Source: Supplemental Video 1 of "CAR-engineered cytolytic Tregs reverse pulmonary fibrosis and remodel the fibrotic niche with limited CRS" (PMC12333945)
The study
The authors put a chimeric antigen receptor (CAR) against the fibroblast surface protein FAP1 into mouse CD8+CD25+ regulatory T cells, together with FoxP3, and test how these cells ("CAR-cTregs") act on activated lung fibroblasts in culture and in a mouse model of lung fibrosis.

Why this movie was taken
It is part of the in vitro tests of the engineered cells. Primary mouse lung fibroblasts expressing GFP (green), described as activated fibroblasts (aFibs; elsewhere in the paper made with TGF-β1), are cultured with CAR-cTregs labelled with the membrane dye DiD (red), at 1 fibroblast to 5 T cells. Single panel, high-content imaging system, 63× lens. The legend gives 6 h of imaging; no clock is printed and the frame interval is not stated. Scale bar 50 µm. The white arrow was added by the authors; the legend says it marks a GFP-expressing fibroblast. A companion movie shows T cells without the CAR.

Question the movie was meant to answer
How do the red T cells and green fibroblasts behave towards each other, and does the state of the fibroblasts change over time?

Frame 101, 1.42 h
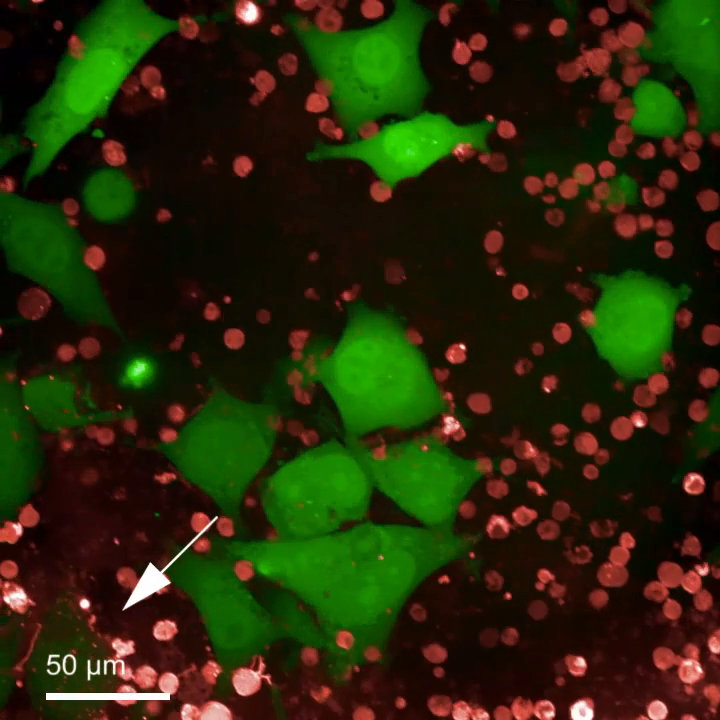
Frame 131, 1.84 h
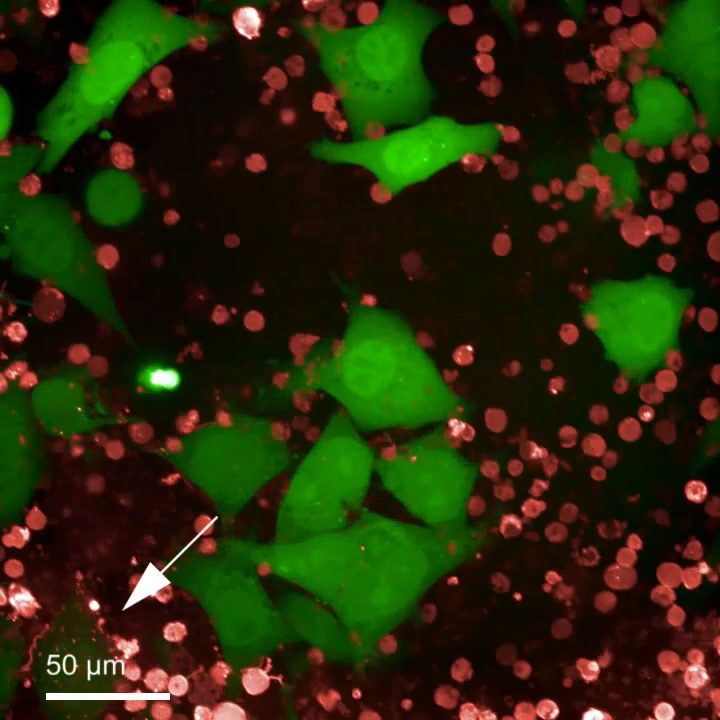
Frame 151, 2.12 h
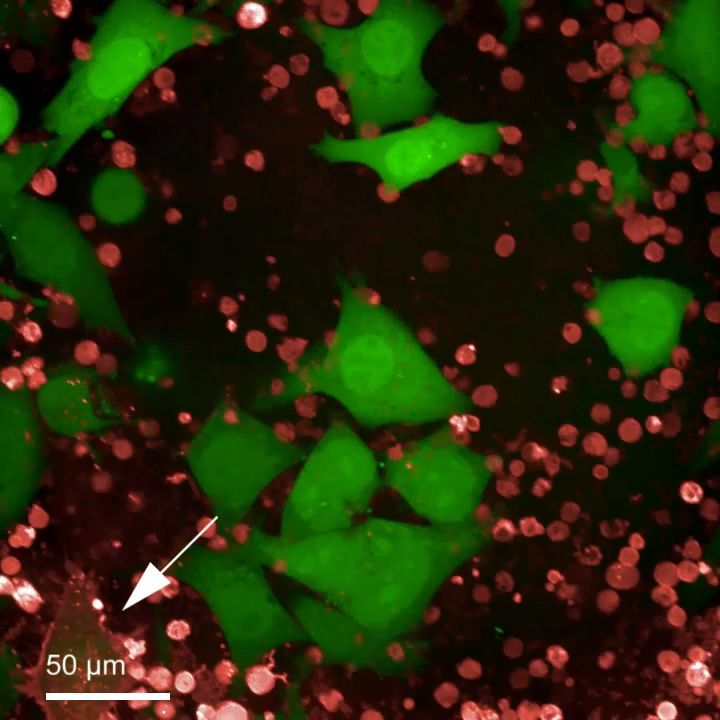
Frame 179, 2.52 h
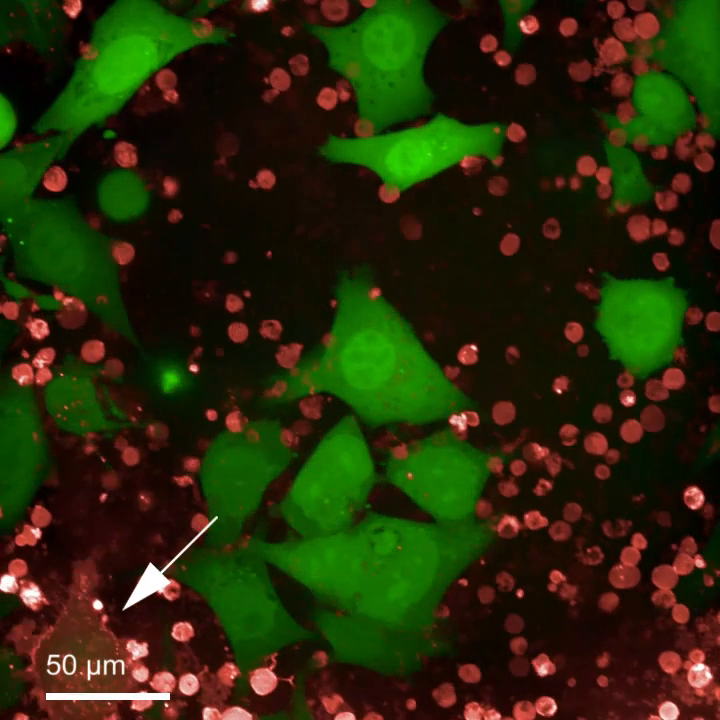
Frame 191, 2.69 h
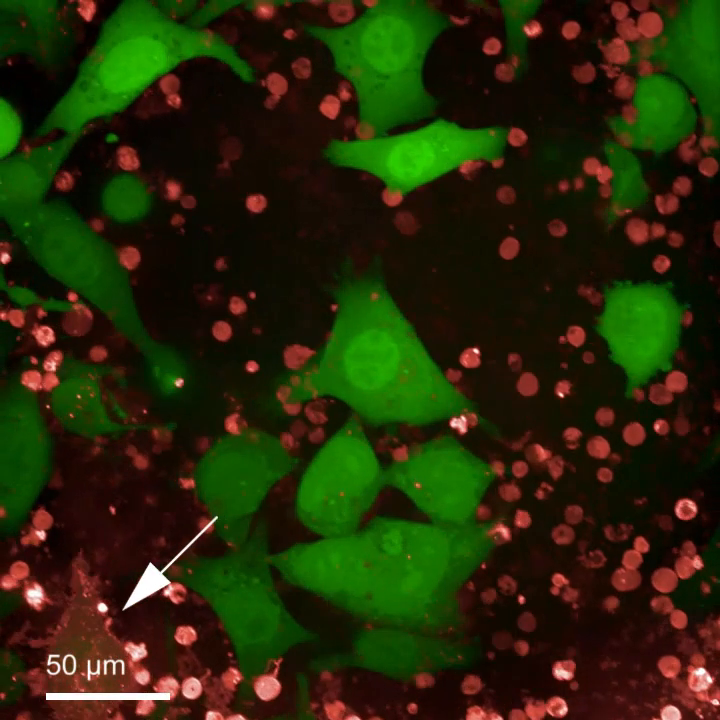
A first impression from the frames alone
Intact fibroblasts accumulate DiD puncta; one cluster beside the nucleus moves with its cell. Frames: puncta are sparse early, common after 3.2 h, and by 5.24-5.82 h one cluster sits beside the nucleus and travels with the advancing cell, while GFP persists. Inference: the material is attached or internal, probably collected into endosomes or lysosomes. Fibroblasts would then be taking up T-cell membrane, by debris uptake or trogocytosis, without dying. Earlier notes report puncta without the CAR, so FAP1 binding may not be needed.

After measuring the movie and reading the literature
Some living fibroblasts gain T-cell dye specks
Over six hours about four in ten lung fibroblasts in this film gain small specks of dye from the surrounding T cells, one moving fibroblast carries a bunch of them beside its nucleus, and specks also appear when the T cells lack the targeting receptor.

The tests that would prove uptake - optical sections, a lysosome marker, dye-only medium, a viability stain - cannot be run on these files. What follows is what the films show without them.

Fibroblasts sit among DiD-labelled T cells for six hours, recorded at 42 real time points. In the main film, objects with at least three red specks over GFP rise from 2 of 18 to 9 of 22; image noise alone gives 2 of 22 at the end. Density rises from 0.42 to 5.26 per 1000 um2, against 0.98 to 2.09 outside the cells, at every threshold tried and even over 16 um from T cells. Noise is about 13% of the late count but about 40% at 3.2 h. The speckled cell goes from 2 specks to 15, then 9; another fibroblast stays at zero.

The advancing cell is the best single case: its cluster travels about 40 um with the nucleus while neighbouring T cells hardly move. This is one cell, already loaded when it enters view. A wider test of whether specks follow moving fibroblasts gave 6 of 11 in the main film, which is no evidence; 12 of 13 in S2; and no usable tile in the no-CAR film. So 'carried by the cell' is shown for one cell and supported in one other film, and is untested without the CAR.

Accumulation repeats in S2 (13 of 22) and the no-CAR film S4 (12 of 29), but is weak in S3 (2 of 23). The CAR is therefore not required for specks to appear; with one no-CAR field a modest effect remains possible.

The most likely cause is uptake of T-cell fragments or vesicles. T cells beside the speckled fibroblast disappear as it loads, which fits debris, yet the paper measures only about 5% T-cell apoptosis (Fig. S4C), which leaves room for nibbling or vesicles. Protein-borne dye is a real alternative. Lysosomal storage is inference from position only, and GFP is not displaced at the specks.

The paper does not report the specks: its text, movie legend and Figs 2, 3, S4, S5 and S16 deal with killing, activation and migration. The nearest known result is DiD-marked T-cell membrane entering breast cancer cells; fibroblast engulfment of dying cells is old knowledge. New here are the recipient cell and the live timing. The practical use is a caution: red dye specks on a fibroblast in these films do not by themselves show CAR-directed attack.

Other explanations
1. Nibbling of live T cells (trogocytosis): about 15%. For: late density highest 1.6-4 um from T cells in main (7.81 vs 4.36 beyond 16 um) and S2 (9.24 vs 3.32), and the low T-cell apoptosis. Against: that zone catches T-cell edges; density is nearly flat beyond 4 um in S4; no event resolvable at 8.6 min. 
2. Free or protein/lipoprotein-carried DiD: about 15%. For: this route is shown for another lipophilic dye. Untested here. 
3. Debris stuck to the surface, or above/below cells: about 15% for scattered spots, given 6/11 in the follow test; debris lying loose is under 3% for the tracked cluster, but surface-attached carried material is not excluded. 
4. Noise or bleed-through: rejected as the whole cause (negative spots about 13% late in main), but it is a large share of mid-movie counts (about 40% at 3.2 h). 
5. CAR-driven capture: not supported; one no-CAR field cannot exclude a modest effect.

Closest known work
Nearest: PMC11967428 (opened): DiD-labelled primary T cells with breast cancer cells 10:1, 4-16 h; DiD bodies inside recipients, CD45 transfer needs contact. Same dye and direction. Left as new here: primary lung fibroblasts as recipients, live timing, and a CAR/no-CAR comparison of one no-CAR field. 
PMC10749292 (opened): CAR molecules move from CAR-T to tumour cells, filmed; there tied to CAR and antigen. 
PMC5712531 (opened, a check, abstract returned): fibroblast engulfment of apoptotic cells long known. 
PMC10353338 (opened): DiI transfers to unlabelled cells and is punctate. 
PMC5699187 (opened): lipophilic dye carried by proteins and lipoproteins. 
PMC13277170 (opened): FAP CAR-T; passages returned mention no membrane transfer. 
PMC5741716 (abstract only): lung fibroblasts take up MSC vesicles.

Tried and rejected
First count timed out and marked noise; threshold raised, negative control added. GFP exclusion at spots: no dip. Follow test, first version: tiles overlapped and stage shifts (8.0 px in S4, 6.3 in S3, 4.2 in S2 at about 3.3 h) inflated it; rejected. Corrected version: main 6/11, S4 0 decisive, S2 12/13. Distance to T cells does not separate contact from debris. Build-up of the cluster in the advancing cell: dropped, it enters loaded. CAR dependence: not found. Lower GFP threshold did not rescue S3 (4/29). The diffusely red arrowed cells were not analysed.

